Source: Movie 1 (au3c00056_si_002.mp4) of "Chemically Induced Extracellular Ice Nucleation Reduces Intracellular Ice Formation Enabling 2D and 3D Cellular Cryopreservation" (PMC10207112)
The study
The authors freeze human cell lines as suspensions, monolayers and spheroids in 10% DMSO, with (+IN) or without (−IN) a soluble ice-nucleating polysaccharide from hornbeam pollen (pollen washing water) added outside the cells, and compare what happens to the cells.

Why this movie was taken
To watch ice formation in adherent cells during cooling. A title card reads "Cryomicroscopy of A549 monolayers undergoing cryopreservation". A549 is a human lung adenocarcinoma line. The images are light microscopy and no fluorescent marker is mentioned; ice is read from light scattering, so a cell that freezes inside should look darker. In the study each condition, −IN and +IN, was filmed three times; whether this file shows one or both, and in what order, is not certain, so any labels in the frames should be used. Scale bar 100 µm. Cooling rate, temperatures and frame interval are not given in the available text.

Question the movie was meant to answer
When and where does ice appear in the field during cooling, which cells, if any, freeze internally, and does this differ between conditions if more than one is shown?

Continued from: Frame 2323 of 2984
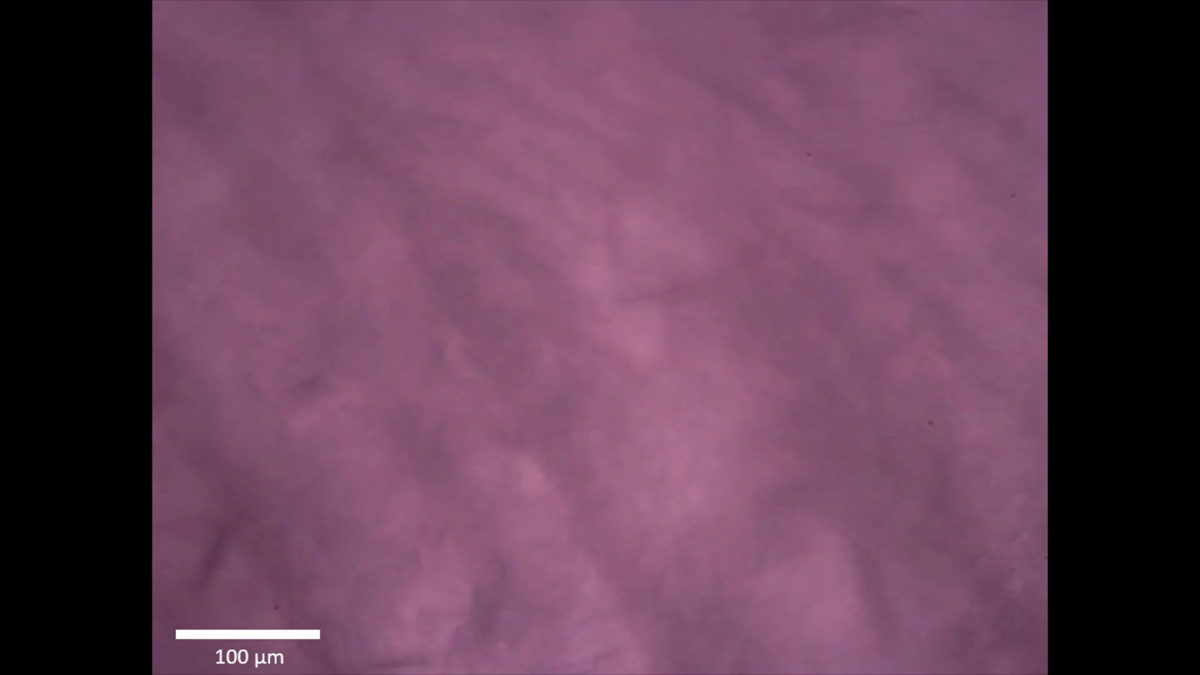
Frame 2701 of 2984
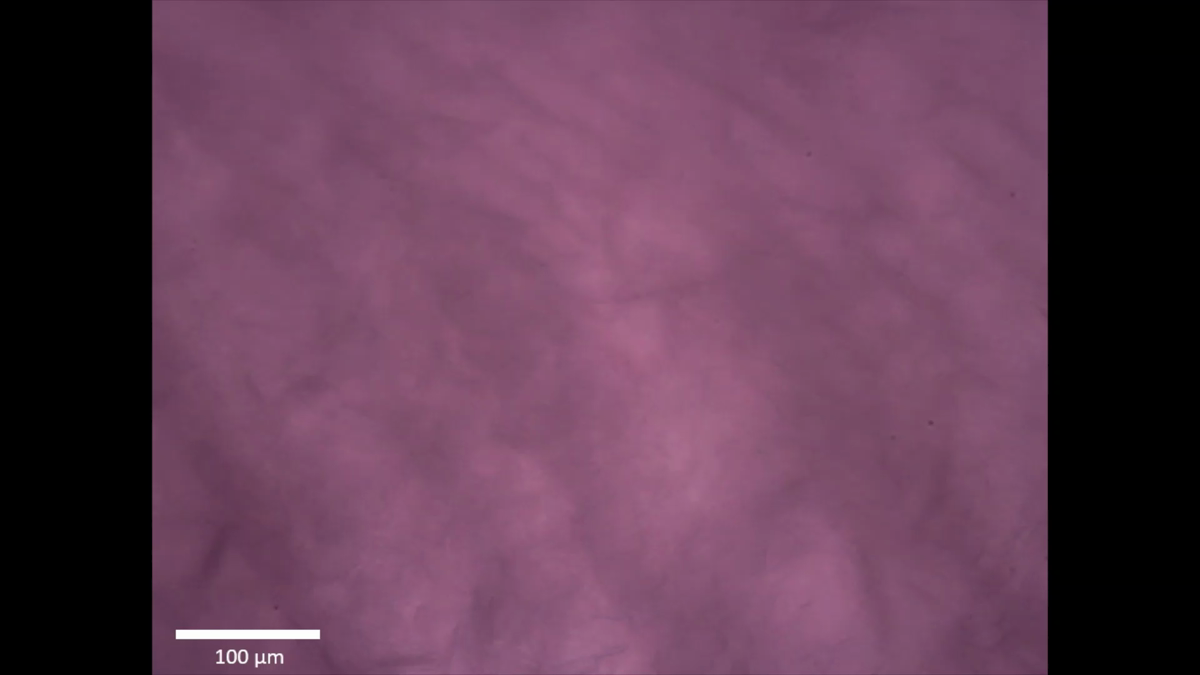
One +IN cell now probably freezes inside. Within a single view, an elongated patch of roughly 25 by 45 µm, the size of a spread A549 cell, darkens by about 3% and then stays dark in place. It lies where a faint spread cell was visible before the medium froze. An abrupt, confined and lasting change of this kind matches the fainter events in the −IN cells. A local shift in the ice is a weaker alternative, because the bands around the patch keep their positions.

No other patch does this, so there is no sign of ice passing to neighbours. A single late event fits the authors' statement that none or very few cells froze with the nucleator, and it shows that the haze does not fully hide internal freezing. It also shows that one cell could still hold freezable water long after outside ice arrived.

Meanwhile the haze dims slowly by about 7% and then levels off, and the bands barely soften further. Ice growth is probably slowing. The other cells may have dried enough for their cytoplasm to become concentrated and viscous, but neither their volume nor their membranes can be seen.

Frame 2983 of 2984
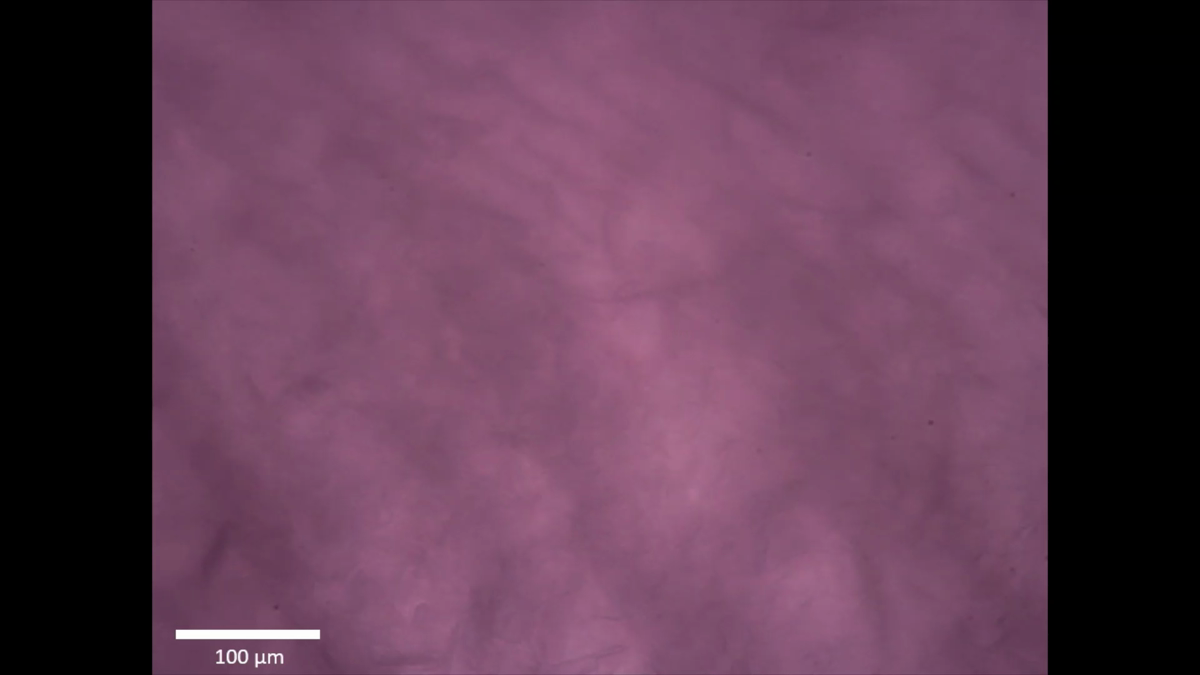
The +IN cells reach the end of the movie with no further internal freezing visible. The ice over them has almost stopped changing: the bands and bright patches keep their places, brightness is flat, and no new patch the size of an A549 cell darkens. The one cell-sized patch that darkened earlier stays dark, as lasting internal ice would. Either most freezable water has already become ice, leaving a small, viscous, solute-rich remainder, or cooling has slowed or stopped; without temperatures I cannot tell.

Across the movie, the clearest difference lies inside the cells. In −IN, at least 24 traced cells darkened one after another once the medium had frozen; in +IN, one probable case appears. That fits earlier, milder nucleation by the pollen polysaccharide, which would give cells time to dry, though the nucleation temperature is not shown. The comparison is not perfectly fair, because the early +IN ice was too restless, and too covered by the caption, for faint events to be seen. The way ice crossed the medium does not separate the conditions, since both fields filled within about one camera image. Dehydration and survival after thawing were not seen.

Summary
A549 cells in 10% DMSO exchange water with their medium. Outside ice concentrates the remaining liquid and should draw water from cells; if ice arrives late, at deep supercooling, less water can leave before the cytoplasm freezes. Frame numbers give order only, since playback speed and temperature are unknown.

In −IN, attached cells stay in clear liquid to 716. Faint streaks appear at 721, and the whole field darkens between 763 and 767. Long afterwards, from 1011 to about 1381, single cells darken abruptly and stay dark. A second group starts in liquid at 1789. Ice fingers cross it at 1871–1876, and the movie identifies it as +IN. Its ice softens and dims, nearly stopping after about 2600. One cell-sized patch darkens abruptly at 2461 and stays dark.

The pollen polysaccharide probably starts outside ice at milder supercooling, giving cells longer to dry. Drying, membrane state and survival were not visible.

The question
Largely answered. Outside ice fills the −IN field between 763 and 767, and enters +IN from the upper left at about 1871. The site of nucleation is not seen in either.

In −IN, internal freezing follows outside ice cell by cell: an untraced round cell (1011), 12 and 20 (1016), 6 and 17 (1021), 3 and 4 (1026), 28, 9 and 14 (1051–1061), 18, 19, 5 and 15 (1081–1086), 7 and 25 (about 1121–1126), then 16, 26, 1, 24, 10, 22, 2, 23 and 21 (about 1136–1381). That is 24 of the 28 cells the authors count as frozen, out of 88; 8, 11, 13 and 27 could not be confirmed, and no cell of the other class darkened.

In +IN, one probable event (2461) fits the authors' "none or very little". Events before about 2240 could have been hidden by shifting ice and the caption.

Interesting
1. Frozen cells touch one another more than chance predicts: 13 contacts between them, against about 4.5 expected if the class were shuffled among the cells. Several freeze after a touching neighbour (15 after 14, 16 after 14, 15 and 18, 7 after 9, 26 after 25, 23 after 22). But 3, 20, 1, 24, 10, 2 and 21 freeze without a frozen neighbour, and 79 and 84 stay unfrozen beside frozen ones. Grouping is clear; passage through contacts is a good guess, since uneven outside ice could also group cells. Test with high-speed imaging and junction blockers or knockouts.

2. The first −IN cell to freeze was a round, loosely attached one that the authors did not trace. Rounded cells have less surface for their volume, so they may dry more slowly and freeze sooner. This is one cell, so low confidence. Test by scoring rounded and spread cells separately across replicates.

3. One +IN cell appears to freeze long after outside ice arrived. It may have dried slowly or met a late membrane failure. Moderate confidence in the event, low in its cause. Test with a volume dye and a membrane-integrity dye during cooling, and matched-temperature seeding without the polysaccharide.

